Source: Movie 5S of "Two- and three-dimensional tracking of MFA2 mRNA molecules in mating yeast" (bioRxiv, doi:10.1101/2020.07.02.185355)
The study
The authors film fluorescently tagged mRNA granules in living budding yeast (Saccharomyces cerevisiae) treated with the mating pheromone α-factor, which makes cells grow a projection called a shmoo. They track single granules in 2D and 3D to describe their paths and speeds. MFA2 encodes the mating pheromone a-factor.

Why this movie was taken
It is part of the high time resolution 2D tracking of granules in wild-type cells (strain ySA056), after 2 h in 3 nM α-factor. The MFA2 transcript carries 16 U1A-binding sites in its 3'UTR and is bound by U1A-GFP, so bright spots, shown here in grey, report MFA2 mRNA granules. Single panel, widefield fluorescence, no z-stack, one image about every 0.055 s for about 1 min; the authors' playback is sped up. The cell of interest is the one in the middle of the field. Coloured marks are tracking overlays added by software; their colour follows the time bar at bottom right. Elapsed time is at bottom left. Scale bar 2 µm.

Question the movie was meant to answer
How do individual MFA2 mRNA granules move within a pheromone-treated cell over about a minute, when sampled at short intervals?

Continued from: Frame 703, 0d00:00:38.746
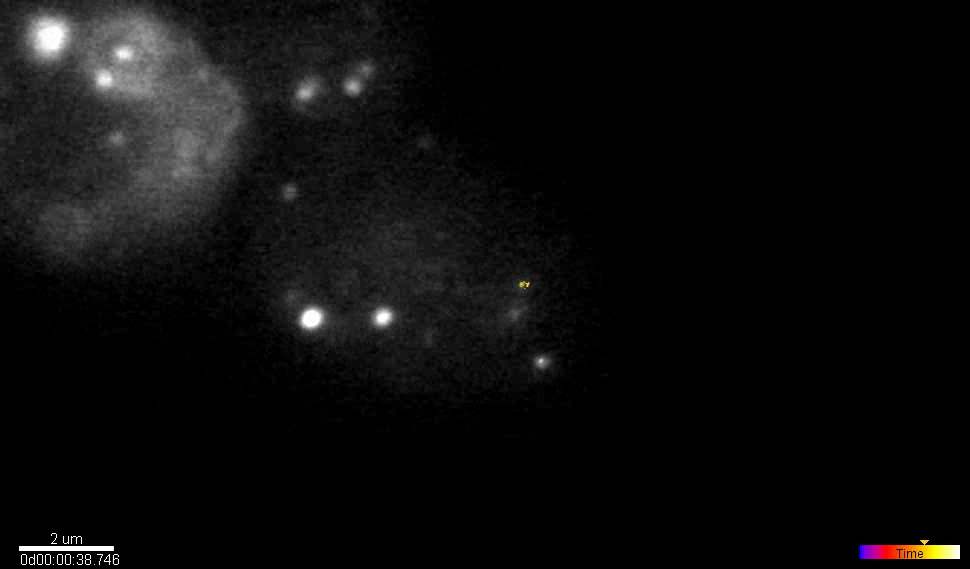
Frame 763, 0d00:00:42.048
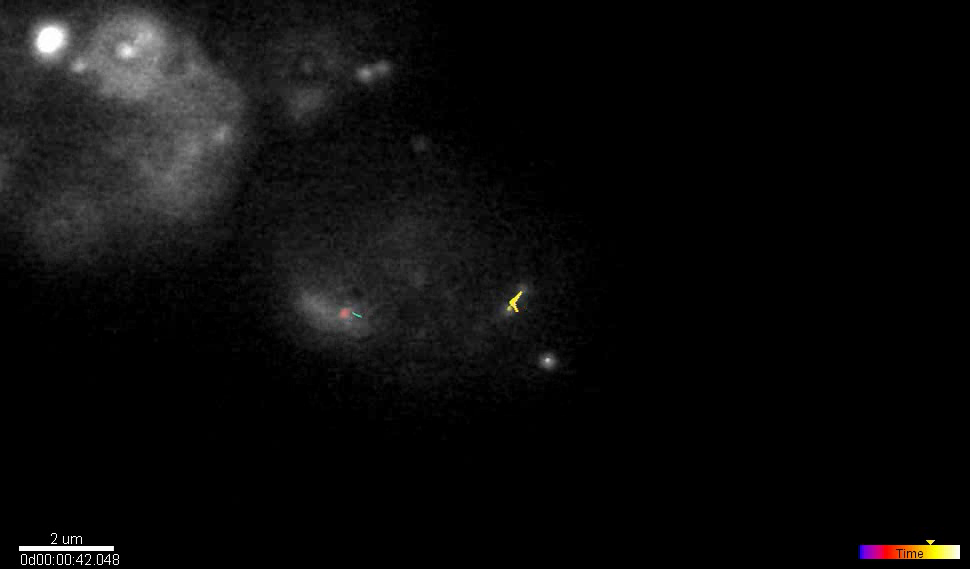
The middle cell's two brightest MFA2 granules leave focus on different schedules, so they move independently in depth. The brightest elongates by 39.3 s, then spreads into a dim patch and remains broad, shifting only about 0.3 µm sideways. The central granule stays compact, moves about 0.5 µm aside by 39.8 s and loops back, then shifts another 0.5 µm toward that patch in the last 0.55 s, blurring. Their images now overlap, but docking or fusion cannot be inferred. A final pull is possible, though the loop before it fits diffusion better.

The granule on the side facing the neighbour travels farthest here: about 0.8 µm between 38.7 and 40.8 s, including a 0.5 µm hop to the cell margin in the last half second, and then fades. This could be delivery to the cortex or diffusion that happened to end there.

In the third cell, two granules part from roughly 0.5 to 0.8 µm, then return to 0.4 µm, supporting shared confinement.

One edge granule still shifts only 0.1 µm. The other's sudden 0.5 µm track step ends where a dim second granule sat, so the tracker may have switched granules; I would not call this release from anchoring.

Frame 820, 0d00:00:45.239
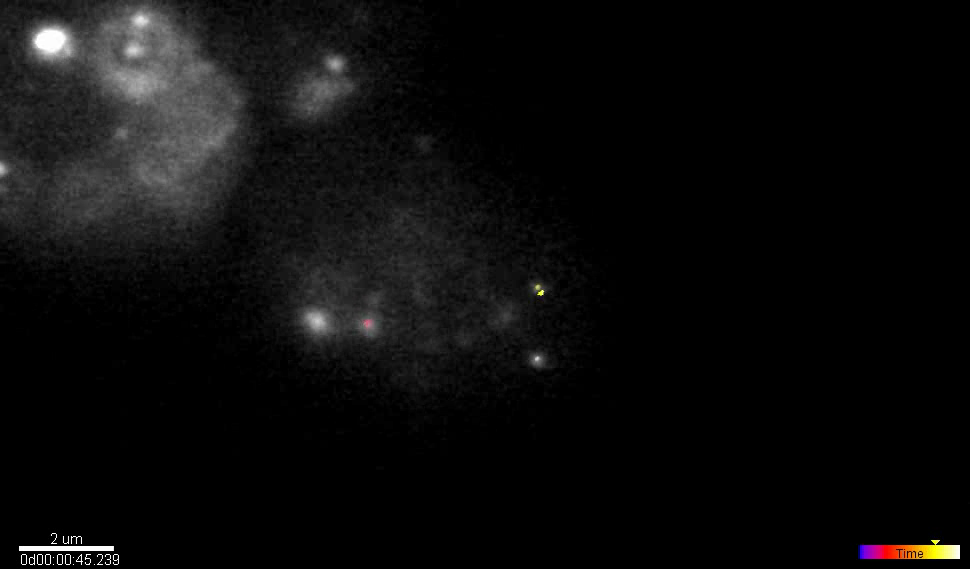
The two central MFA2 granules part again, so their overlap was a crossing in projection rather than fusion. The tracked one sharpens by about 43.0 s and lingers within about 0.2 µm until 44.1 s, then shifts roughly 0.4 µm away in 1.1 s, perhaps by diffusion or a brief pull. The brightest stays a broad patch until then and condenses by 45.2 s about 1.1 µm from it, moving only some 0.3 µm sideways, so it returned mainly through depth. The long straight track joining them at 44.1 s probably reflects swapped identities.

Tracker switching also looks likelier at the far edge: the track jumps back to the upper edge granule, which had stayed faintly visible in place, while a separate dim granule appears about 0.9 µm inward. Both edge granules then shift only about 0.2 to 0.3 µm, still loosely held.

In the third cell, the pair merges and one spot travels about 0.6 µm, ending beside the third granule's blur. The neighbour's lumpy body again resolves into distinct spots, supporting a loose cluster.

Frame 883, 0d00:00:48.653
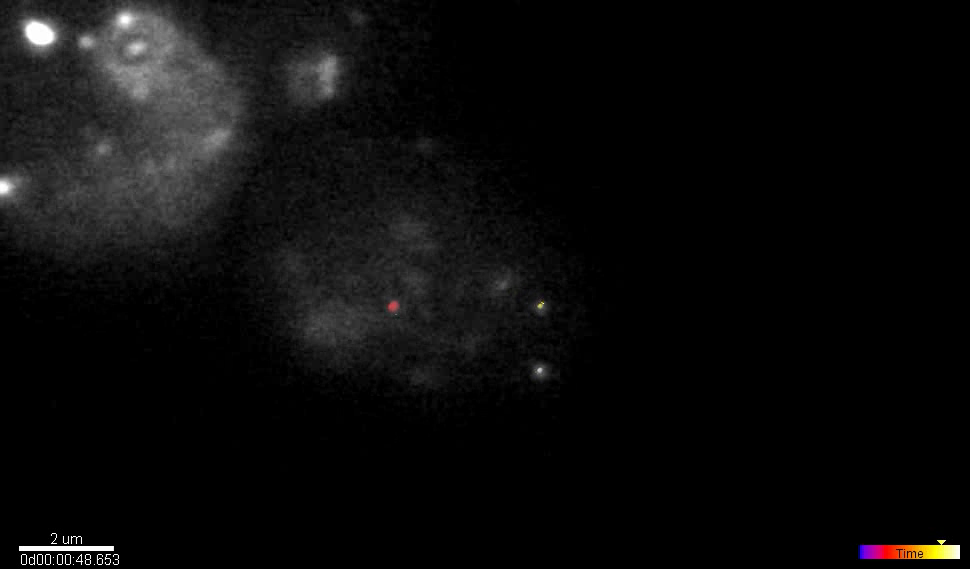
The MFA2 granules keep moving in depth on independent schedules, while sideways moves stay short and often reverse. The brightest granule in the middle cell elongates by 45.8 s, then spreads into a dim patch and stays broad, its centre shifting only about 0.4 µm, so it has probably left focus again rather than come apart. The tracked central granule moves about 0.4 µm, returns by 46.9 s, pauses, then covers some 0.7 µm in 1.2 s along a curving path as it dims. That burst could be a brief actin-based pull, but the doubling back before it fits diffusion.

Both edge granules drift 0.25 to 0.35 µm in the same direction, though not in step, so their hold is loose.

In the third cell, the blur condenses and three distinct spots appear by 45.8 s before overlapping again, strengthening the case for three granules sharing a narrow zone.

In the neighbour, a small granule glimpsed from about 42 s is now clear beside the brightest body. It has probably entered focus or emerged from that body's glare, though splitting is possible.

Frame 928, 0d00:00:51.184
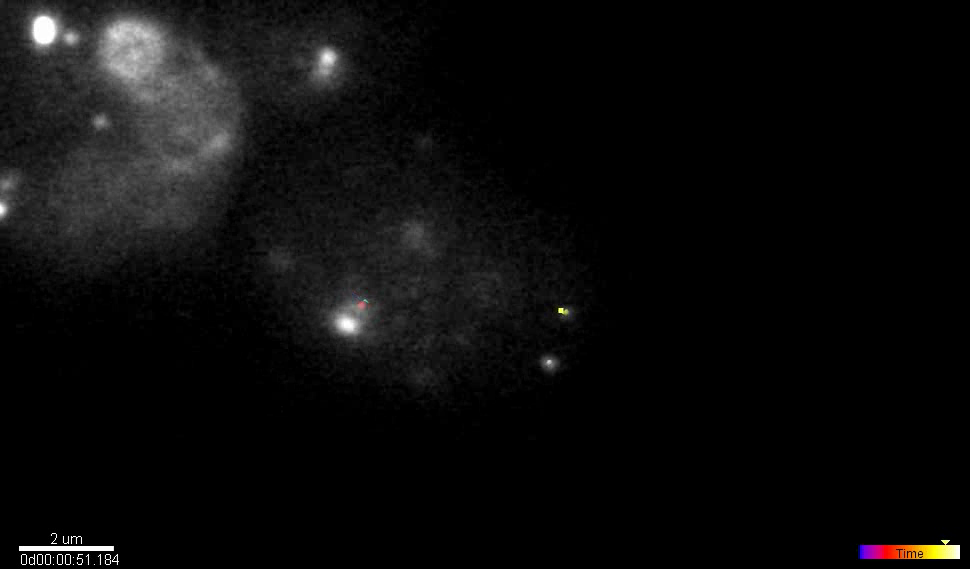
The upper edge granule now makes the steadiest one-way move of this stretch, weakening the idea that it is anchored. It drifts outward about 0.5 µm in 2.5 s without visible reversal, while the lower one moves about 0.25 µm outward. Followed back through its brief fades, this is probably the granule tracked since the start, and it now lies about 2.8 µm along the far margin from its first position. It got there by alternating dwells and moves. A slow actin-based pull could explain the present drift, but so could diffusion or a slight shift of that end of the cell; shmoo growth, known to take many minutes, is too slow.

The brightest MFA2 granule condenses progressively from 49.4 to 50.7 s, its centre moving only about 0.3 µm, again a return to focus rather than reassembly. The central track is lost as its granule blurs, then resumes by 50.3 s beside the brightest, ending 0.5 µm from it. That may be the same granule or a tracker switch, so neither transport nor docking follows.

In the neighbour, a ring-like granule spreads into a broad disc, probably leaving focus.

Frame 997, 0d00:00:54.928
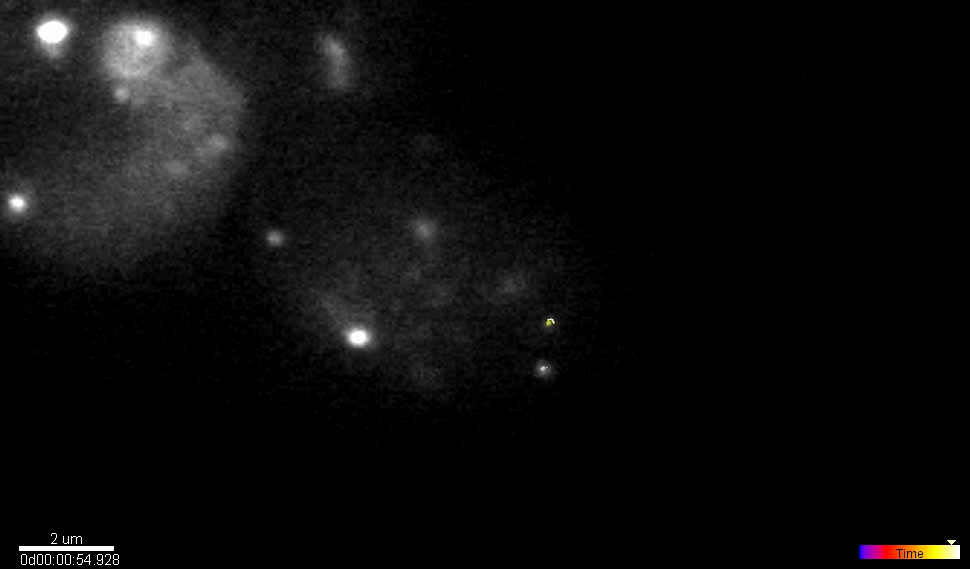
The upper edge granule gives back most of its outward drift, returning about 0.35 µm, mainly between 52.4 and 54.3 s. This weakens my suggestion of a slow one-way pull and fits loose confinement again. The lower edge granule shifts inward only about 0.2 µm.

In the middle of the cell, the track beside the brightest MFA2 granule did mark a distinct second granule. The two overlap at 52.4 s, then separate clearly and sit 0.4 to 0.5 µm apart until 53.6 s. By 54.3 s only one compact, brighter spot remains; a faint blur beside it at the end suggests that the companion left focus, though fusion cannot be excluded.

Toward the neighbour, a granule of the middle cell blurs at about 52.5 s and again at 53.1 s, and a spot, probably the same one, reaches the cell margin about 0.6 µm away by 53.4 s. It then swings back inward and sharpens about 0.5 µm from its starting position. Moving to the margin and leaving it within a second shows motion in depth and sideways, without capture at the cortex.

In the neighbour, a small granule moves about 0.75 µm in uneven steps toward the broad disc, while a compact spot brightens over that disc, probably a separate granule entering focus.

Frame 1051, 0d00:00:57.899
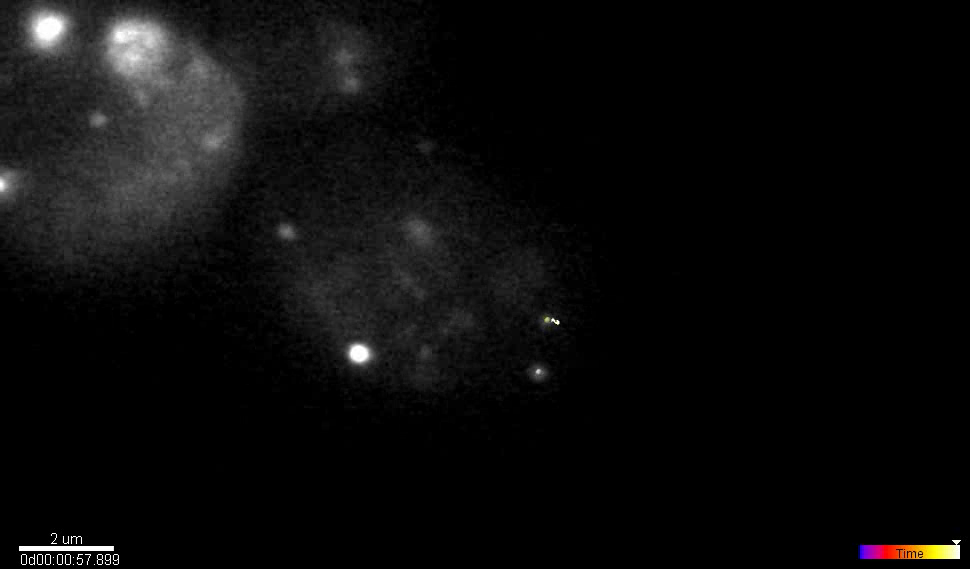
In this last stretch, the most directed MFA2 granule is in the neighbouring cell. The small granule that had approached the broad disc now moves almost straight away from it, covering about 1 µm by 56.9 s. That is roughly 0.5 µm/s, and it then turns back about 0.25 µm. A brief actin-based pull is plausible, although the reversals at both ends still allow diffusion. The disc's compact spot is lost, a ring appears, and then several bright patches, consistent with overlapping granules changing depth.

In the middle cell, the brightest granule stays compact and follows a curved path within about 0.4 µm. Its companion does not clearly return, so loss of focus versus fusion remains unresolved. A short track starts nearby, but only faint haze is visible there, so it is weak evidence for transport.

Both edge granules stay within about 0.2 µm, and the one toward the neighbour makes a 0.3 µm excursion. From second to second, short, reversible moves have dominated here, yet they can add up: the upper edge granule remains more than 2.5 µm from where it started.

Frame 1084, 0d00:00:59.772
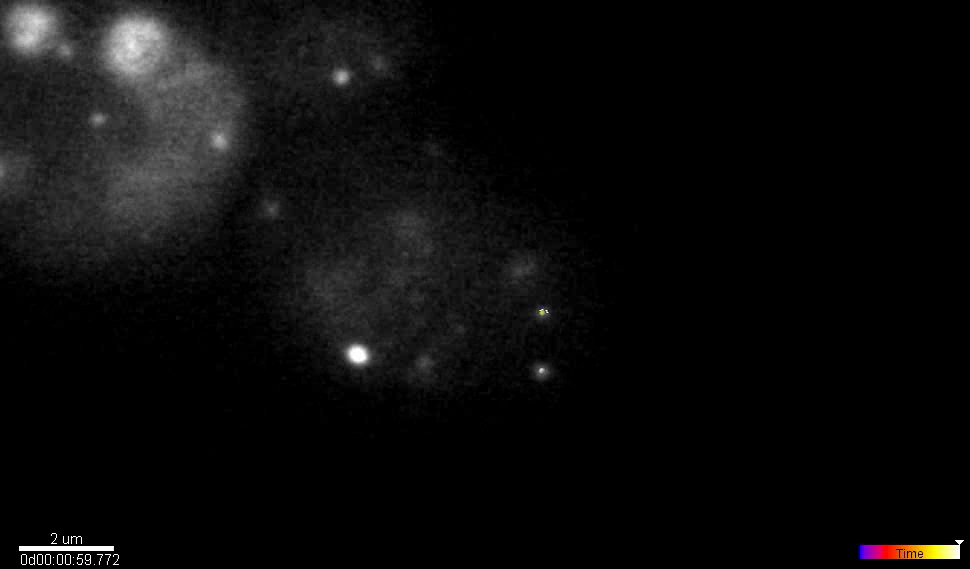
The neighbour's small MFA2 granule, probably the one that made the 1 µm run, now behaves like a diffusing particle. It swings around a loop up to about 0.4 µm wide and, after a quick last step in about 0.3 s, ends almost where it began. This weakens the case for sustained actin-based transport, though that earlier burst could still have been a pull.

In the middle cell, the brightest granule stays within about 0.15 µm, with no companion clearly reappearing. The granule toward the neighbour makes a net move of about 0.55 µm outward in uneven steps, fading and returning as expected if it crosses the focal plane. The upper edge granule shifts only about 0.2 µm and the lower under 0.1 µm, while a blur inward of them condenses, probably entering focus.

The neighbour's compact bright granule swells into a disc after about 59 s as a third-cell granule sharpens; independent depth motion or a slight focus shift could contribute. Near one minute, reversible steps still predominate. Only some granules are truly confined, however: the lower edge granule and the dim one at the margin facing the third cell remain near where they were seconds after the start, whereas the upper edge granule ends about 2.5 µm from its first position.

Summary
In pheromone-treated yeast, MFA2 mRNA, which encodes the a-factor precursor, gathers into granules, reported here by U1A-GFP. The middle cell holds several from the start. They move independently, in depth as well as sideways: the ring at 0 s condensed into the brightest granule by 9.6 s, which broadened again around 13, 25, 29 to 31 and 40 to 50 s, and each time a compact spot returned, so it probably left focus rather than dissolving. Most sideways moves were pauses and hops of 0.3 to 0.7 µm that often reversed. Displacement depended on the granule. The lower edge granule kept within about 0.6 µm all minute, and a dim granule that reached the margin facing a third cell at about 9 s stayed within about 0.4 µm. The tracked granule instead went about 2.5 µm along the far margin, moving mainly around 11 to 12, 24 to 29 and 47 to 52 s, with dwells between. The brightest shifted about 2 µm between 32.1 and 59.8 s, if it kept its identity through the overlaps. Close encounters at 42 to 45 s ended in separation; one near 54 s stayed unresolved. A neighbouring cell's granule made a nearly straight run of about 1 µm around 55 to 57 s, then turned back.

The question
Over a minute, individual granules moved differently. Mean-square displacement of the two held granules levelled off at about 0.03 to 0.04 µm², as in confinement. That of the tracked granule kept growing roughly in proportion to time, at about 0.01 µm²/s, as in diffusion or in brief pulls between dwells. I saw no unbroken directed run of more than about 1 µm and no coordinated flow. The movie answers the question partly. The comparison of 0, 16.0, 32.1, 45.2 and 59.8 s shows the held edge granule, the tracked granule's progress and the wandering brightest one; 17.6, 24.3 and 38.7 s show reversals. Brief moves, such as those at 3.7 and 28.8 s, could be motor pulls or diffusion. In the authors' myo4Δ movie, four granules I followed also hopped 0.3 to 0.6 µm in a second, so hops of that size do not by themselves show Myo4 transport; that is one cell. Depth loss, tracker swaps near 42 to 45 s and an unclear shmoo limit conclusions about mechanism or destination.

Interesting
First, held and travelling granules shared the outer region. The tracked granule dwelt, moved and dwelt again, like the diffusion and capture suggested for a LAS17 mRNA particle that moved over 2 µm along the yeast cortex (PMC3281097). I am fairly sure of the net travel, although the granule was followed through a faint stretch at 13 to 17 s, and unsure of the cause. Longer tracking with a membrane marker, latrunculin A, which disrupts actin, and matched myo4Δ cells would test this.

Second, the brightest granule and the dimmer tracked one both travelled, while two other dim granules stayed, so brightness, a rough guide to RNA content, may not set mobility; local surroundings may matter more. Confidence is moderate, because focus alters brightness and only a few granules were followed. Fast 3D tracking with single-molecule FISH could compare content with mobility.

Third, the neighbouring cell had about twice the diffuse signal and larger bright bodies. Cells may differ in MFA2 RNA, reporter level or pheromone response. The difference is clear, its cause unknown. It matters because MFA2 association with P-bodies has been attributed to overexpression (PMC8137142). FISH for MFA2, measured U1A-GFP levels and a U1A-GFP control without binding sites would separate these.

